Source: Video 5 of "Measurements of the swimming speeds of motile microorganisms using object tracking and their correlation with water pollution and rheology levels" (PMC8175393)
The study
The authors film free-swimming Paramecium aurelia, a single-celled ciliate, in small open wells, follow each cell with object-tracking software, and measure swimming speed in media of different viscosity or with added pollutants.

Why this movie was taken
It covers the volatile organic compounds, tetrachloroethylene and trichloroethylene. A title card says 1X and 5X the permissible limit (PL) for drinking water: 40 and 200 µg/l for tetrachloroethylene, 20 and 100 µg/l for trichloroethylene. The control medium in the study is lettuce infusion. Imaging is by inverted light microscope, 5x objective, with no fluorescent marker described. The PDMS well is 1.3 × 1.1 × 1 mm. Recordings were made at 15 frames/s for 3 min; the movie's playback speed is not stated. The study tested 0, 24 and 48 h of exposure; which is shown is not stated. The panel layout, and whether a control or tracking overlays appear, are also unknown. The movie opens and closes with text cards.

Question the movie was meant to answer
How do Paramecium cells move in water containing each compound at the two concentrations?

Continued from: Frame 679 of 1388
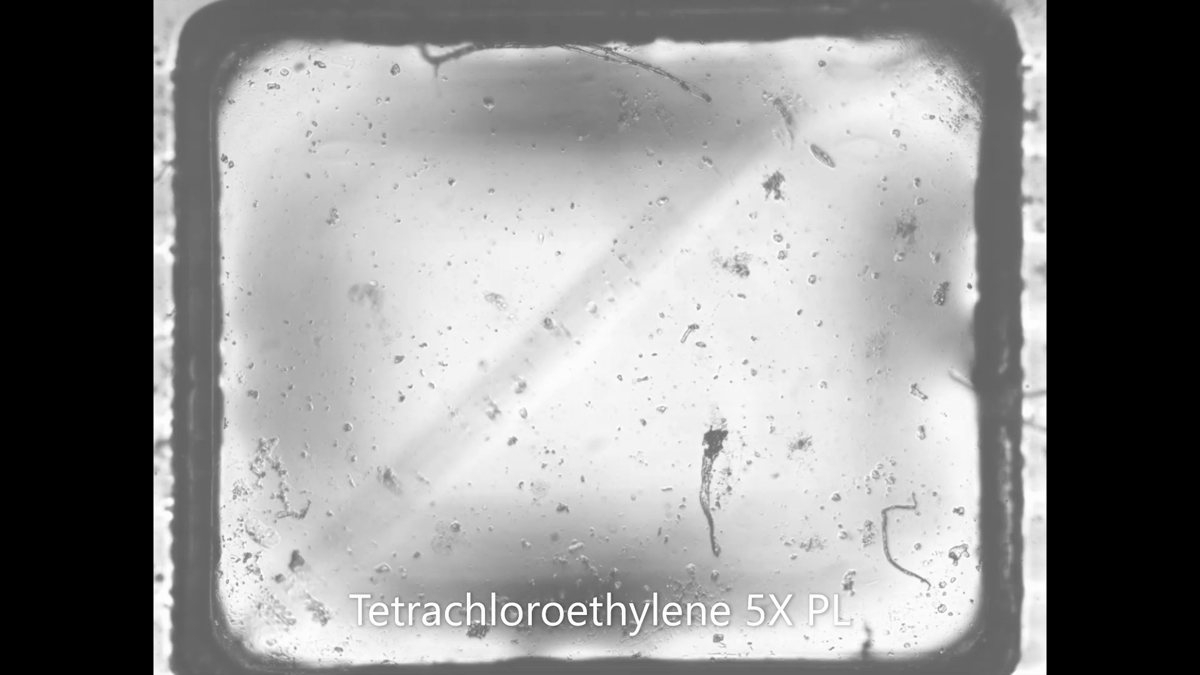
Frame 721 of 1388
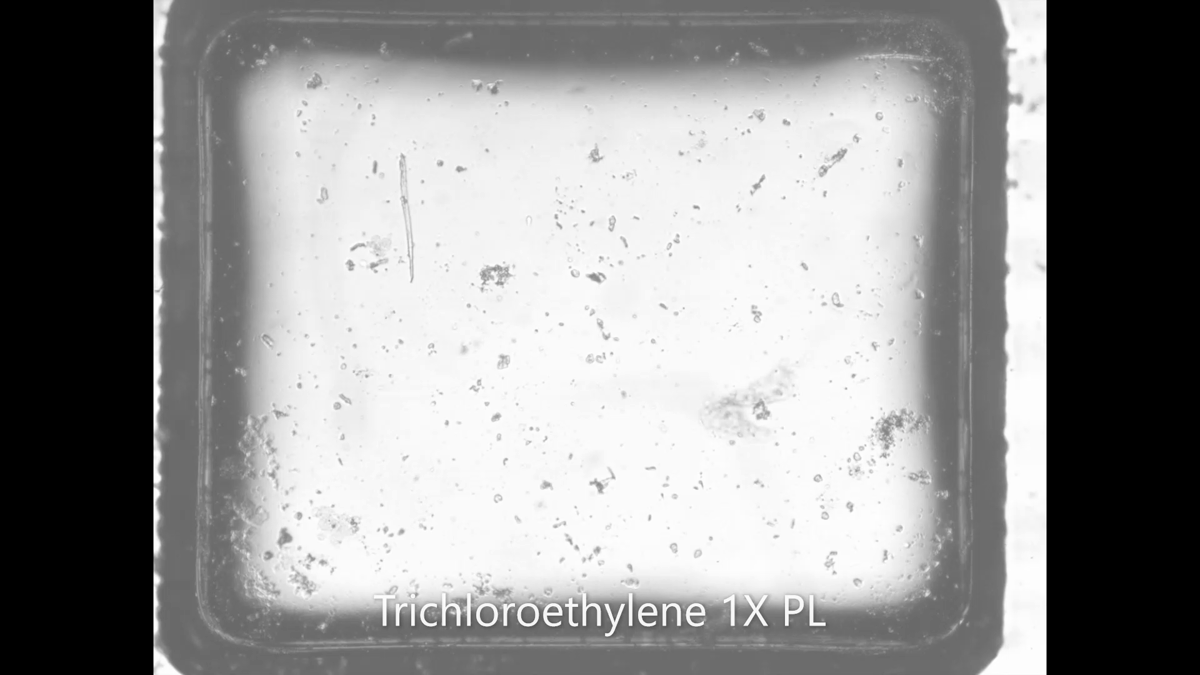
The Paramecium in 5X tetrachloroethylene keeps gliding away from the side wall in its last visible moments, so its cilia still give net thrust. It advances about half a body length along its axis toward a dark clump of debris, without visibly stopping, reversing or pivoting. It held its recovered speed but did not reach the 1X cell's rate. Whether it would have browsed on the clump or backed away is unknown, because the recording ends before contact.

A new recording then opens, labelled trichloroethylene 1X (20 µg/l), with different debris, and a Paramecium is already swimming in it. It shows as a faint pale spindle in the dark band along the far wall, gliding parallel to that wall and then angling away from it toward the water. It travels about a tenth of a body length per frame, as fast as the 1X tetrachloroethylene cell in open water, so neither this dose nor the wall has visibly stalled it. The elongated bodies near the upper right keep their places and are probably debris.

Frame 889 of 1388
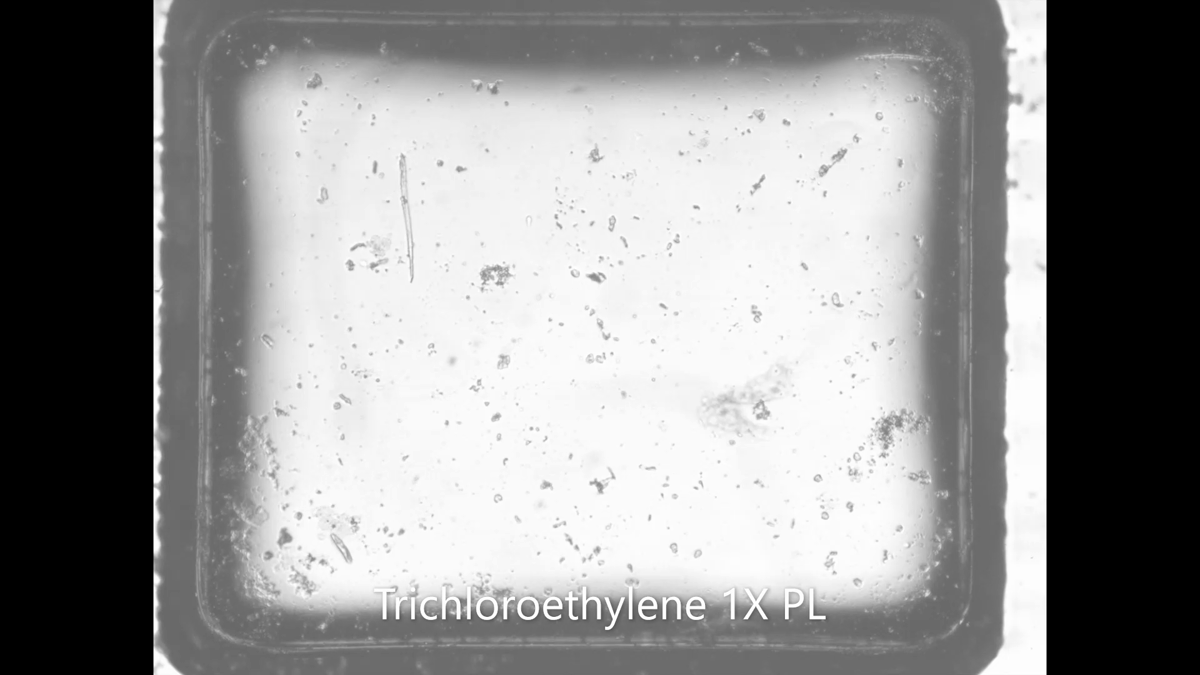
The Paramecium in trichloroethylene at 1X swims steadily around the well, so its cilia deliver sustained thrust and it can still steer. The cell leaves the far wall's shadow near the upright fibre, curves across open water, and meets the side wall almost head-on. It swings through about a right angle and follows this wall, then peels off and crosses the debris in the lower corner toward the next wall. It can be followed nearly throughout, so this is one cell.

Its open-water pace is about a tenth of a body length per frame, much like the 1X tetrachloroethylene cell. It drops to a little over half of that during the turn at the wall, then recovers while the cell is still beside the wall.

No backing shows even at that steep contact, so deflection and wall-following explain the turn better than a strong calcium-driven reversal. This does not show blocked channels: in P. tetraurelia, only about a tenth of contacts with pillars triggered the reaction (PMC10206458). Tiny specks creep in unlike directions, so a current is not carrying the cell. With no control, normal speed is not established.

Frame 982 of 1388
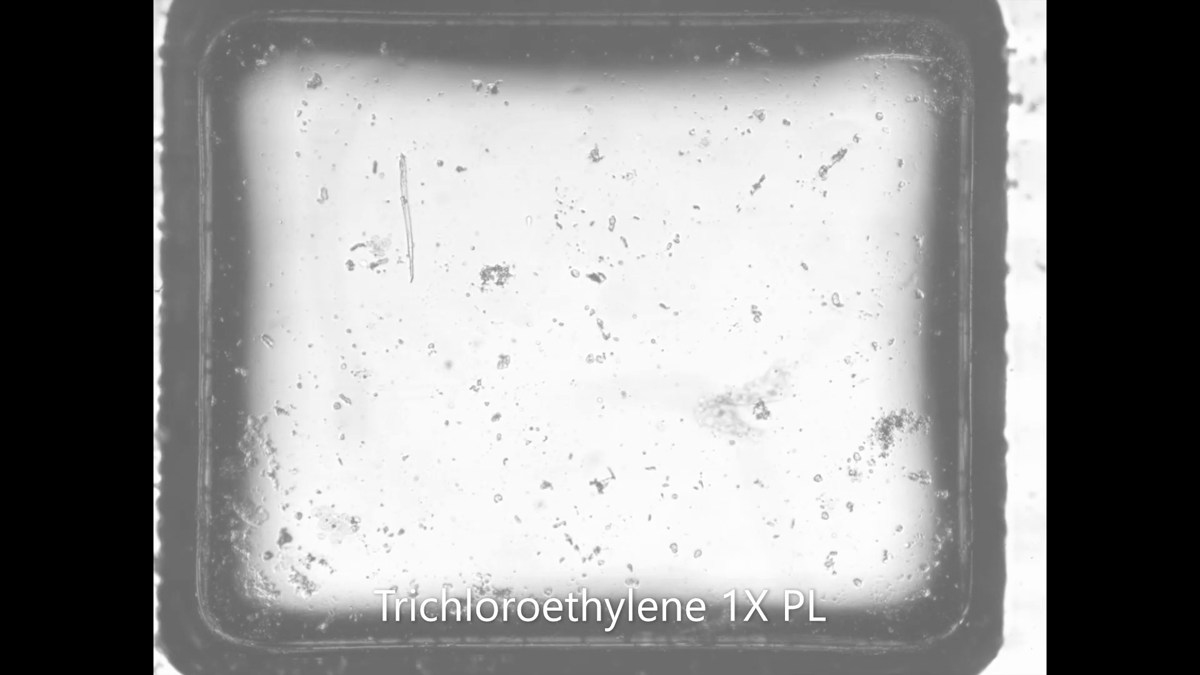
The Paramecium in 1X trichloroethylene swims out of the corner into the adjoining wall's shadow, and turns to travel along this second wall. It keeps its open-water pace up to the shadow. There it is barely traceable for about thirty frames and shifts by only one or two body lengths. It probably slowed or turned at the wall, but movement in depth would also look like this.

It then reappears as a pale spindle in the dark band, lying nearly parallel to the wall, and glides along it for about two body lengths in eighteen frames, again about a tenth of a body length per frame. Thrust along the wall is therefore as strong as in open water, and whatever happened at the contact left no lasting slowing. The cell then fades from view near the wall.

Following one wall after another fits the known habit of Paramecium of sliding along surfaces (PMC6284593). The disappearance shows neither ciliary arrest nor a solvent effect.

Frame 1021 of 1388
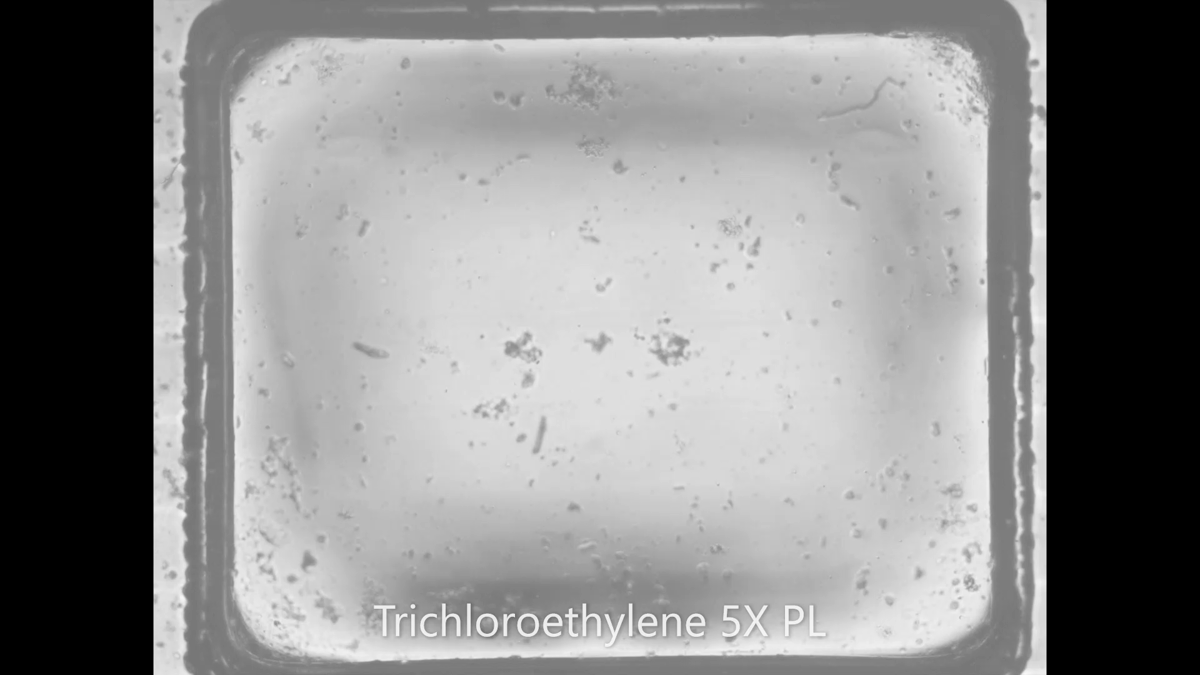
A Paramecium in 5X trichloroethylene (100 µg/l) is probably creeping forward on its cilia: a small elongated body left of the well's centre advances roughly half a body length, mostly along its long axis, and its axis tilts by some 20 degrees. Neighbouring debris stays put, including a similar rod near the centre, so general flow is unlikely. The tilt suggests slight steering, not a strong reversal.

The 1X trichloroethylene recording ended with its swimmer still unseen, so that cell's fate is unknown.

Per frame, this cell is several-fold slower than either 1X cell in open water and close to the early creep of the 5X tetrachloroethylene cell. Slow movement at 5X of both solvents fits a weakened ciliary beat, but browsing would look the same: both slow cells are in focus with settled debris, probably near the floor. The earlier 5X cell also sped up later, so this short stretch does not establish a dose effect.

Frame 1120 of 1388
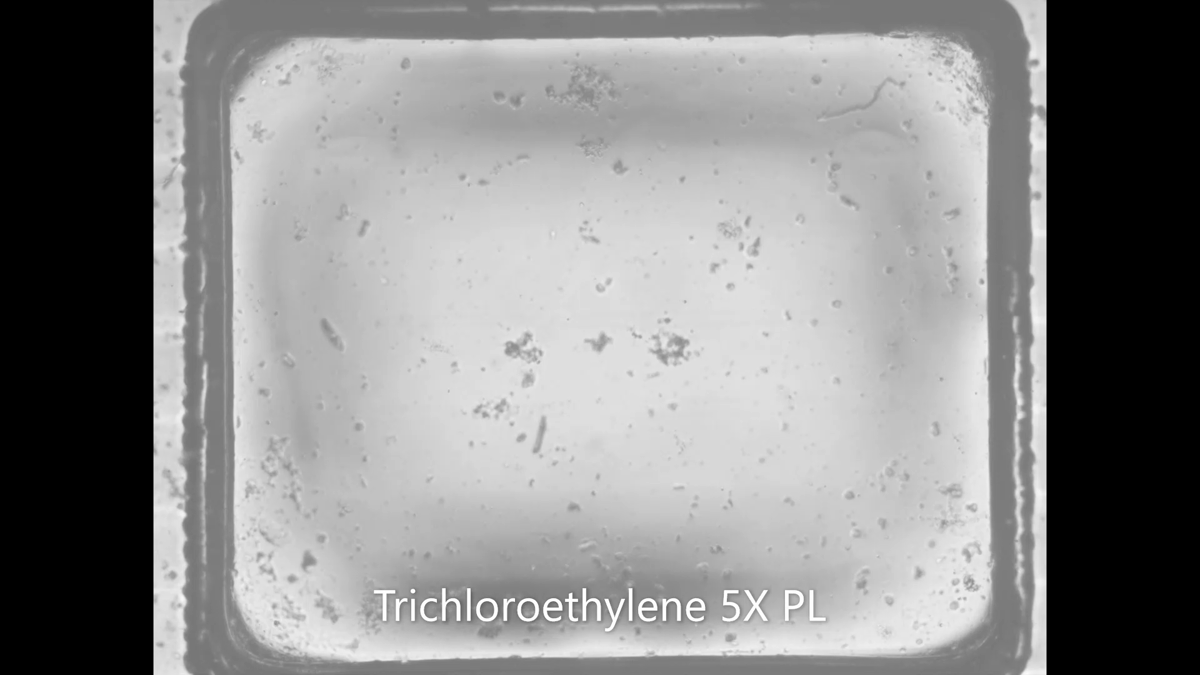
The Paramecium in 5X trichloroethylene keeps creeping forward and now turns steadily, so its cilia still give weak net thrust while probably beating unevenly around the body. Over the interval the cell advances only a little more than one body length toward the near side wall. Its axis swings the same way throughout, by roughly 35 degrees, and the neighbouring debris stays fixed. The steady one-way swing argues against a wobble from helical swimming, and no stop or backing is seen.

The turn begins several body lengths from the wall, so contact with it is not the trigger. Per frame, the pace is roughly a tenth of the 1X cells' open-water speed. Such sustained slowness makes recovery from a brief avoiding reaction unlikely. It fits reduced ciliary drive, but also browsing on the floor with some cilia nearly still.

A second, much smaller oval swimmer, roughly 25 µm long and probably another ciliate or a flagellate, meanwhile loops near the far wall at several times the Paramecium's speed. This water therefore does not slow every swimmer to a crawl, although the species may differ in sensitivity. With one Paramecium and no control, a 5X effect remains unproven.

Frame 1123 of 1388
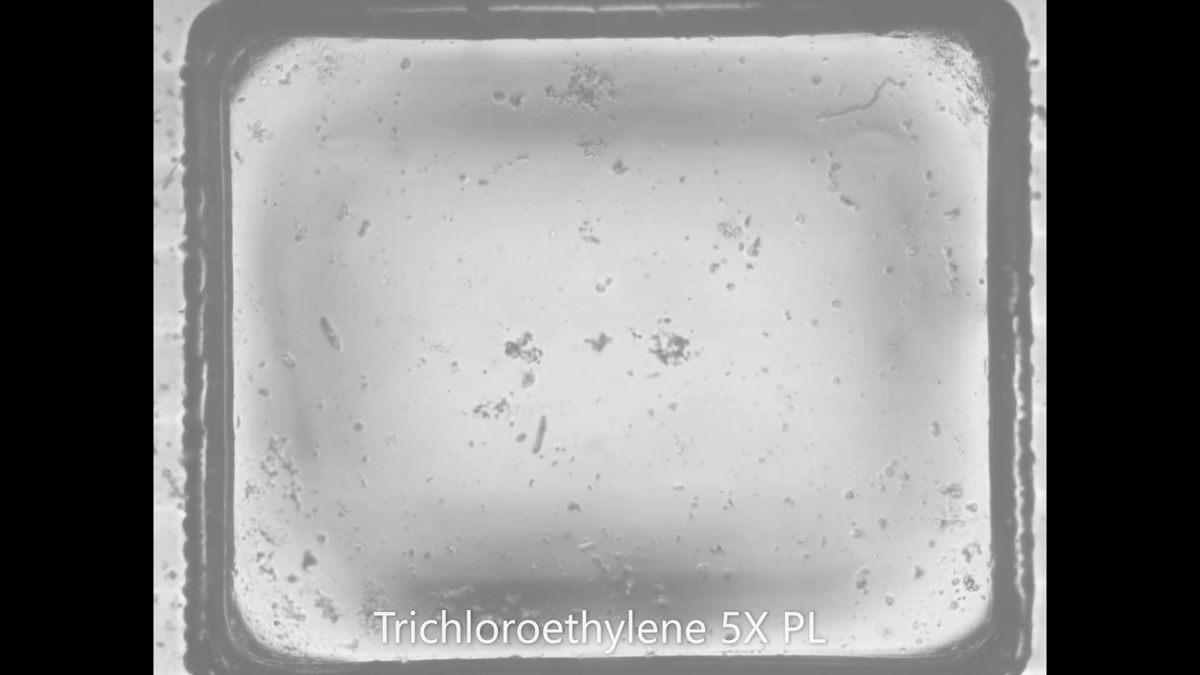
The Paramecium in 5X trichloroethylene does not visibly change its behaviour: its position and axis shift no more than the small variation expected between neighbouring frames, and the debris around it stays put. At its recent creep of roughly one body length per hundred frames, it should advance only a few hundredths of a body length in these three frames, so this stillness does not mean that its cilia have stopped. At the 1X cells' open-water pace it would have moved about a third of a body length, which should be visible, so the cell has not burst into fast swimming or backed away sharply.

No second swimmer appears. The interval therefore adds nothing to the choice between weakened ciliary drive and quiet browsing on the floor, and nothing to the case for a dose effect.

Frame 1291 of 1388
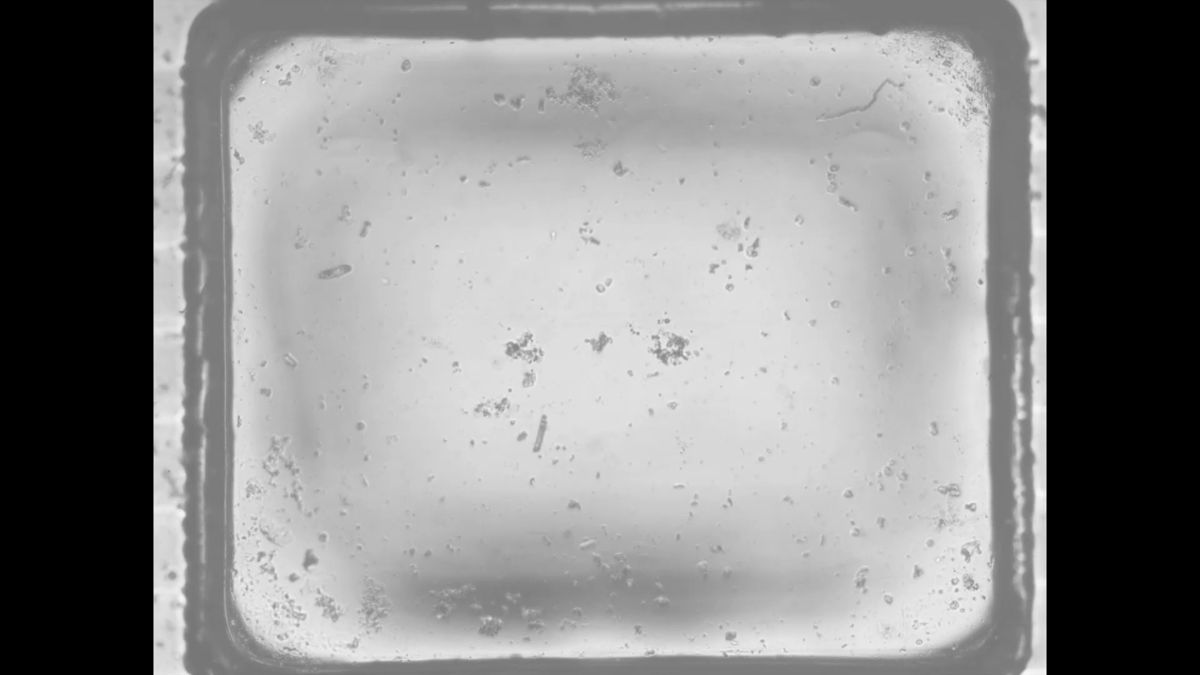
The Paramecium in 5X trichloroethylene curves away from the near side wall, so its cilia still supply weak thrust plus steady turning. It travels about two body lengths, swings its axis the same way by roughly 100 degrees and ends up pointing back toward open water. It stays about two body lengths from the wall, so contact did not turn it, and no backing is seen.

The cell also slips slightly toward the outside of the turn. At this scale water drag removes any skid from momentum, so the thrust is probably off-axis, or the floor is holding the front more than the rear. Its pace stays nearly constant at about a body length per hundred frames. Such a long, smooth arc makes a brief calcium-driven avoiding reaction unlikely. Browsing, surface drag bending the path or solvent-altered beating all still fit.

The small oval swimmer, not quite half the Paramecium's length, circles a debris clump near the far wall at about five times its speed. Tiny specks creep in unlike directions too. Motility as such therefore persists at this dose and no current sweeps the well, which leaves a Paramecium-specific effect or this cell's own behaviour to explain its slowness.

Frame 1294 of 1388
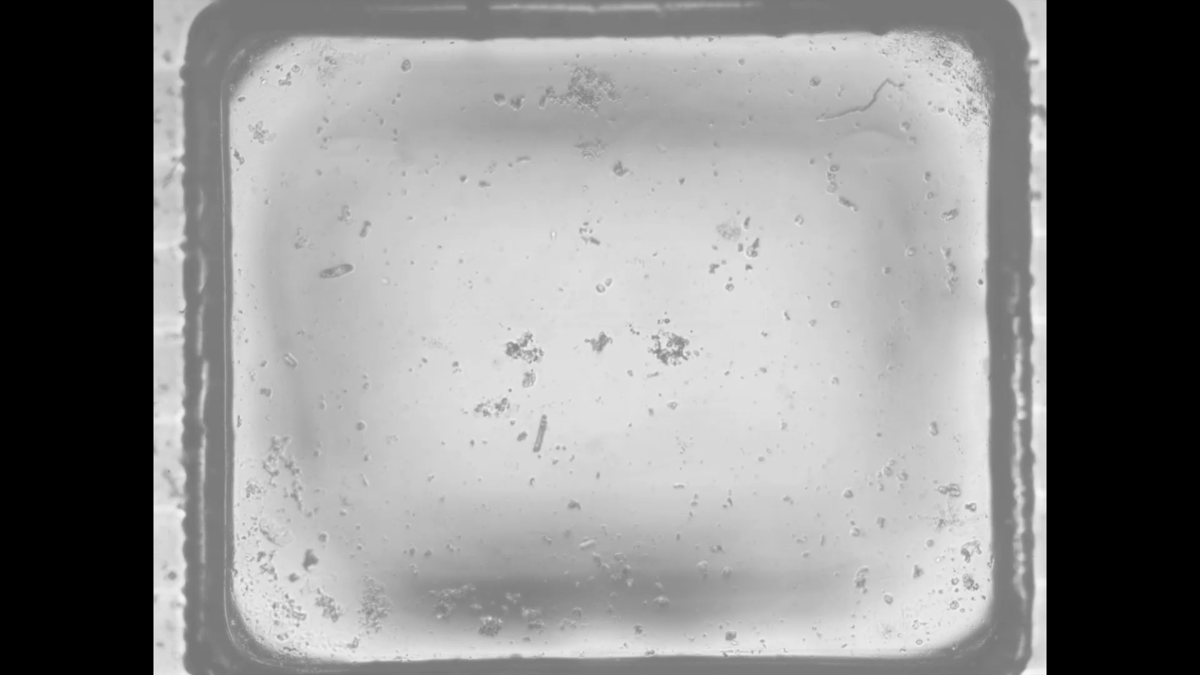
The Paramecium in 5X trichloroethylene shows no clear change in behaviour, and it still appears to be creeping on weak ciliary thrust. Over three frames its body shifts by no more than a few hundredths of a body length toward open water, barely above frame-to-frame variation, while the surrounding debris stays fixed. That is about what its recent pace predicts, so it has neither visibly stopped nor backed up.

Having pointed itself away from the wall, the cell has not burst into fast swimming: at the 1X cells' open-water pace it would have moved about a third of a body length. The interval is too short to show whether its turn is ending, or to separate quiet browsing on the floor from solvent-weakened beating.

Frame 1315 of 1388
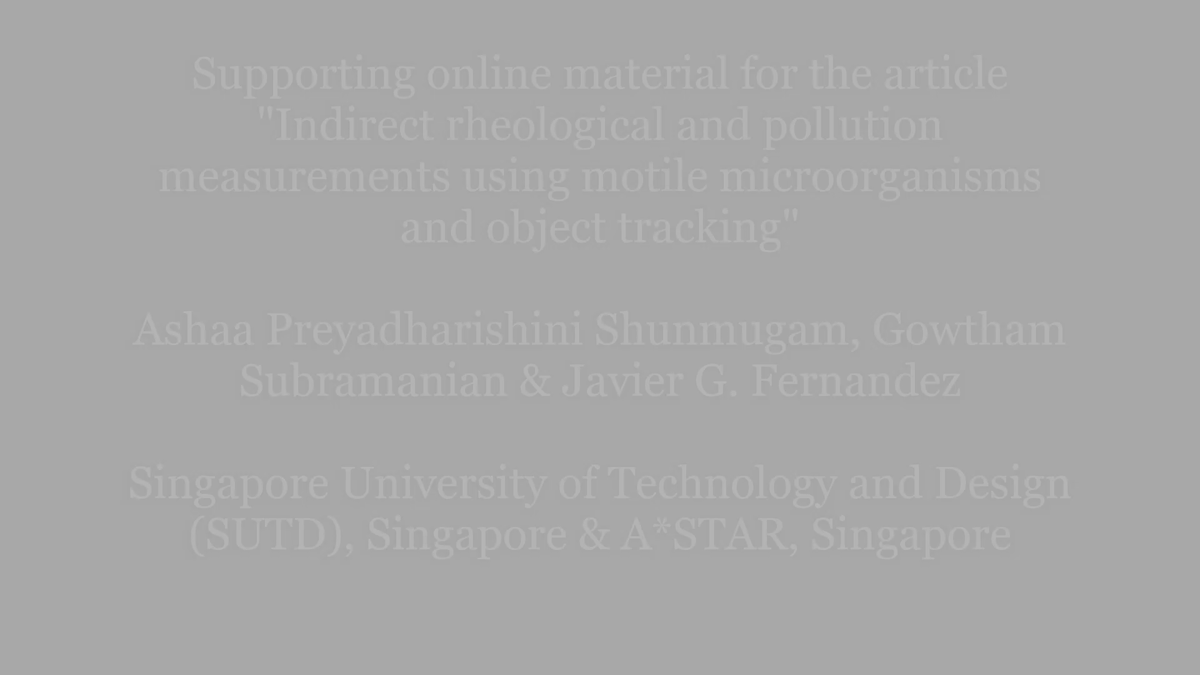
The Paramecium in 5X trichloroethylene was last seen creeping and pointing back toward open water. The recording then gives way to the closing text card, so whether the cell finished its turn or sped up is unknown.

Across the four recordings, the followed Paramecium was fast at 1X of each solvent, even along the walls, and slow with long turns at 5X of each. None was seen to stop for good, so cilia were still working at both doses. The matching pattern in two related solvents fits a shared, dose-dependent weakening of ciliary drive, perhaps through the membrane or the ATP supply, but the movie cannot show either mechanism. Against this, both slow cells were probably near the floor, where they may have been browsing, and the 5X tetrachloroethylene cell backed up, pivoted and partly sped up, so it could still reverse and vary its thrust. A smaller swimmer also moved briskly at 5X trichloroethylene. With one followed Paramecium per condition, no control and unstated exposure times, slowing by the solvents remains a hypothesis. The card's title says motility is used to measure pollution, but adds no evidence about these cells.

